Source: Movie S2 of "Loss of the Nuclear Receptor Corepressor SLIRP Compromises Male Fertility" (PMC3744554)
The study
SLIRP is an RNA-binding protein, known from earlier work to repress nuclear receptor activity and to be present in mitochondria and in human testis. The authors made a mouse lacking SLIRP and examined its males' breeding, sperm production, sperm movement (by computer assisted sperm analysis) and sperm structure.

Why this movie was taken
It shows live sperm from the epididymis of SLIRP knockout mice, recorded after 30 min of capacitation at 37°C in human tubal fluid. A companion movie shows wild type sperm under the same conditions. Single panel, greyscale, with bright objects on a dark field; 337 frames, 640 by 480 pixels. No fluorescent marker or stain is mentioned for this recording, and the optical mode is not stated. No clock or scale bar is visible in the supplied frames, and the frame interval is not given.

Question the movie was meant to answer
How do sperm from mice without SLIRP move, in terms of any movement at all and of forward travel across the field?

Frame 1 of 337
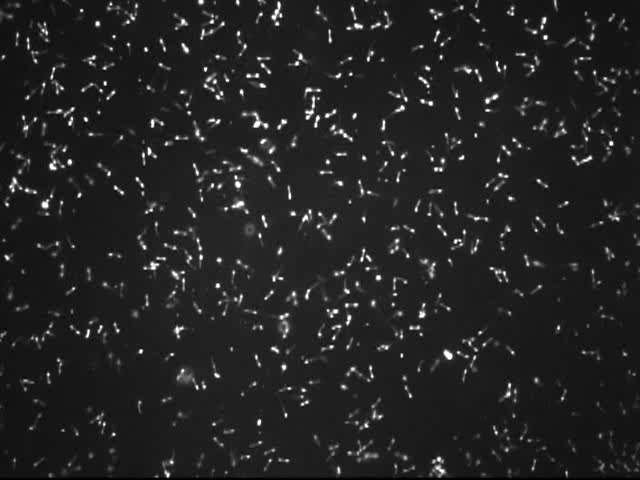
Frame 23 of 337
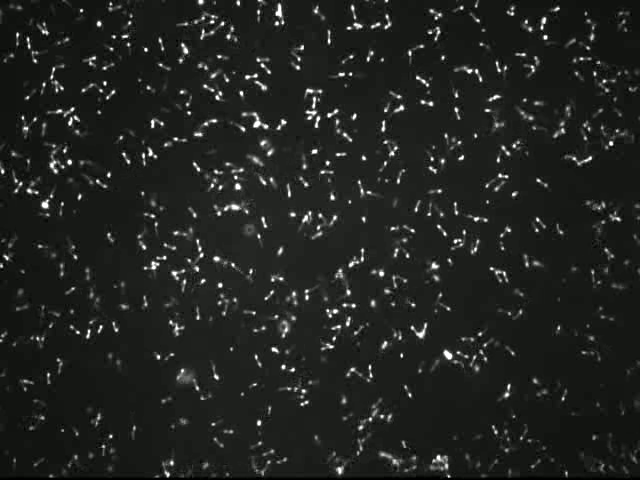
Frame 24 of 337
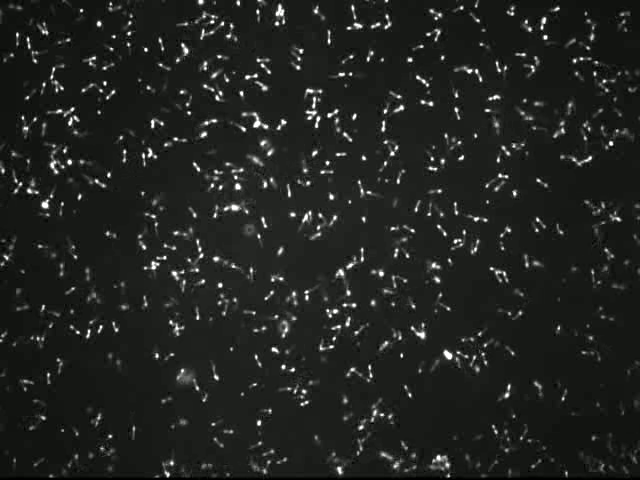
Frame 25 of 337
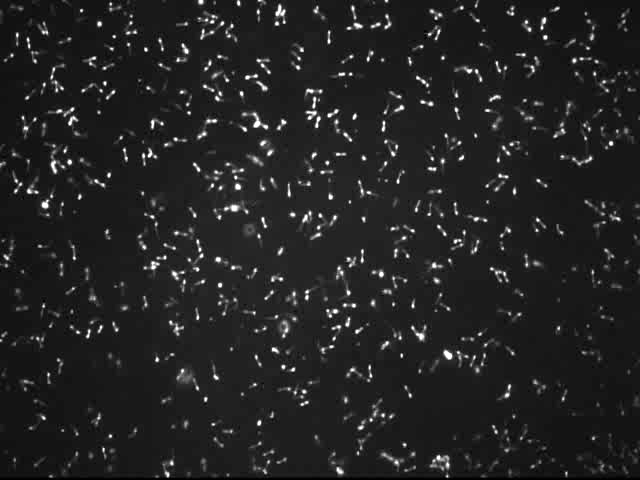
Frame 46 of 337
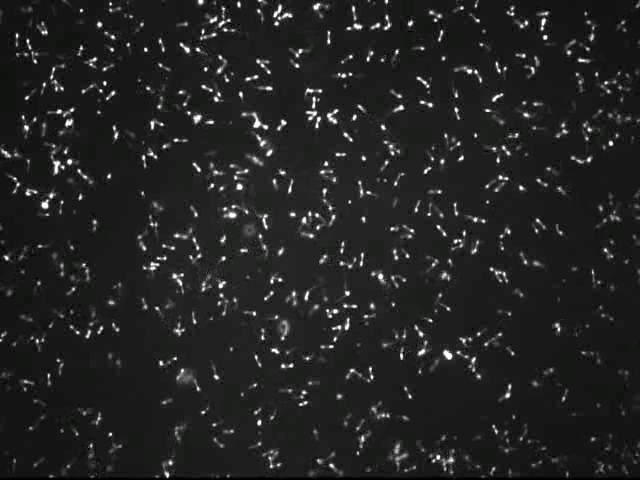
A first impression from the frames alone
The knockout deficit lies more in how far active cells travel than in how many cells are still. From the summary measurements: still fractions are close (54-58% knockout, 46-52% wild type), while shifts above one and a quarter rod lengths in 12 frames are about three times rarer in knockout (6-7% against 21%). Inference: loss of SLIRP mainly reduces conversion of beat into net progress, leaving the ability to beat largely intact. That pattern fits weaker force, an altered waveform or a bent tail better than widespread death. With one recording per genotype, sample preparation could produce the same difference.

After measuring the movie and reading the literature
Knockout film: more still sperm, slower swimmers
In one film per genotype, fewer mouse sperm lacking SLIRP travel far both because more of them are still and because the moving ones are slower, while their paths are about as straight as normal.

The first reader proposed that sperm lacking SLIRP are about as likely to move as normal sperm but fail to turn movement into travel. Replicates, viability staining and tail-beat imaging do not exist here, so cause and mechanism stay untested. I measured the two films with one pipeline.

Long shifts are rarer in knockout: 481 of 7,239 cell samplings move at least 10 px in 12 frames against 675 of 5,383 in wild type, and 53 against 152 move at least 20 px. The near-equal still fractions are not there. A test that asks only whether a head site stays occupied finds 5,264 of 7,239 still in knockout (73%) and 3,022 of 5,383 in wild type (56%). This holds across thresholds, quadrants and windows, and in a pixel measure without detection.

The knockout field is denser but has nearly as many non-still cells per frame, 141 against 157. Adding the static knockout layer to the wild-type film brings cells shifting 10 px from 13.7% to 7.0%, near the knockout's 6.0%.

Still cells are not the whole story, and here the reader is partly right. Among tracked non-still cells, 53 of 1,512 knockout against 152 of 1,536 wild-type samplings reach 20 px, and more knockout ones go nowhere. At 10 px the still excess is slightly the larger part; at 20 px reduced travel is. Movers have 0.74 of wild-type speed, and isolated movers 0.69 (123 and 294 tracks), so crowding is not the sole cause. At matched path length straightness is equal, 0.49 against 0.50, so slowing fits better than lost direction.

Magnification matches. The player bars in S5 and S6 read 12 and 11 s, so both files play near 30 frames per second; the capture rate is unstated.

The paper already reports the main point with better sampling: total motility not significantly different, progressive motility down from 34.4% to 18.8%. Its total-motility bar is also lower in knockout, so the films and the paper differ in degree. I infer that this knockout drop was denser or poorer than average, though genotype may contribute. The mitochondrial and annulus defects that the paper shows are possible causes, untested here. An independent Slirp knockout had normal litters. Mutants with a damaged midpiece junction or annulus also move poorly.

What is left is slower but equally straight movers in one film per genotype: a lead only.

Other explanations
1. Reader's claim (similar still share, poor conversion of beat to progress). For: tracked non-still cells travel >=20 px in 53/1,512 KO against 152/1,536 WT; the paper's CASA has total motility not significantly different, progressive 18.8 against 34.4%. Against: still fractions differ by 17 points and straightness is equal at matched path length. As the whole account of these films: 0.15; as a description of the paper's animals: plausible.
2. Preparation or density (sticking, dead cells). For: 44% more cells in KO, the excess being still cells. Against: isolated movers are still slower. Not excluded; as main cause of the still excess 0.5 to 0.6.
3. Frame-rate or magnification mismatch. Against: same bright-pair spacing, both files play near 30 frames/s, and even doubling the KO window leaves more still cells. Capture rate before export is unknown. 0.05.
4. Crowding error in tracking. For: the static layer lowers WT speed to 2.08. Against: isolated movers give ratio 0.69. As sole cause of slower movement: 0.1.

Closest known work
Nearest: PMC3744554 (source, opened): same result, progressive motility falls more than total motility. What is left as new is only motile-cell speed and straightness in one film per genotype.
PMC4527767 (opened by search terms): independent Slirp knockout with normal litter sizes, contrary to the source on fertility.
PMC7603556 (opened by search terms): lower SLIRP in human asthenozoospermic sperm, both total and progressive motility down; correlative.
PMC10319328 (opened by search terms): Cfap52 knockout mouse, disorganised midpiece-principal piece junction, fewer motile and progressive sperm, altered VAP, VSL, VCL; more severe, different gene.
PMC5386304 (opened by search terms): SEPT12 phosphomimetic mice, annulus loss and weak motility.
PMC5095606 (listing only): Slc22a14 knockout, reduced motility with abnormal flagellar bending.

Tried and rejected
My own first claim, that still cells are the main reason for less travel, was narrowed: at >=20 px travel given movement falls by 0.35 and the non-still share by 0.62. Straighter KO paths at 12 frames (0.55 against 0.50) vanish at matched path length. Per-spot window counts double-count two-spotted cells, so primary spots were used for fractions. Beating on the spot gave mixed results: excursion >3 px with net <8 px is 7.6% of all KO against 9.5% of all WT cells, but net <8 px is 61% against 50% of tracked non-still cells. Second-spot movement in still heads (18% KO, 40% WT) is contaminated by passing cells and not used, though it runs against more tail beating in KO. No exact duplicate frames.

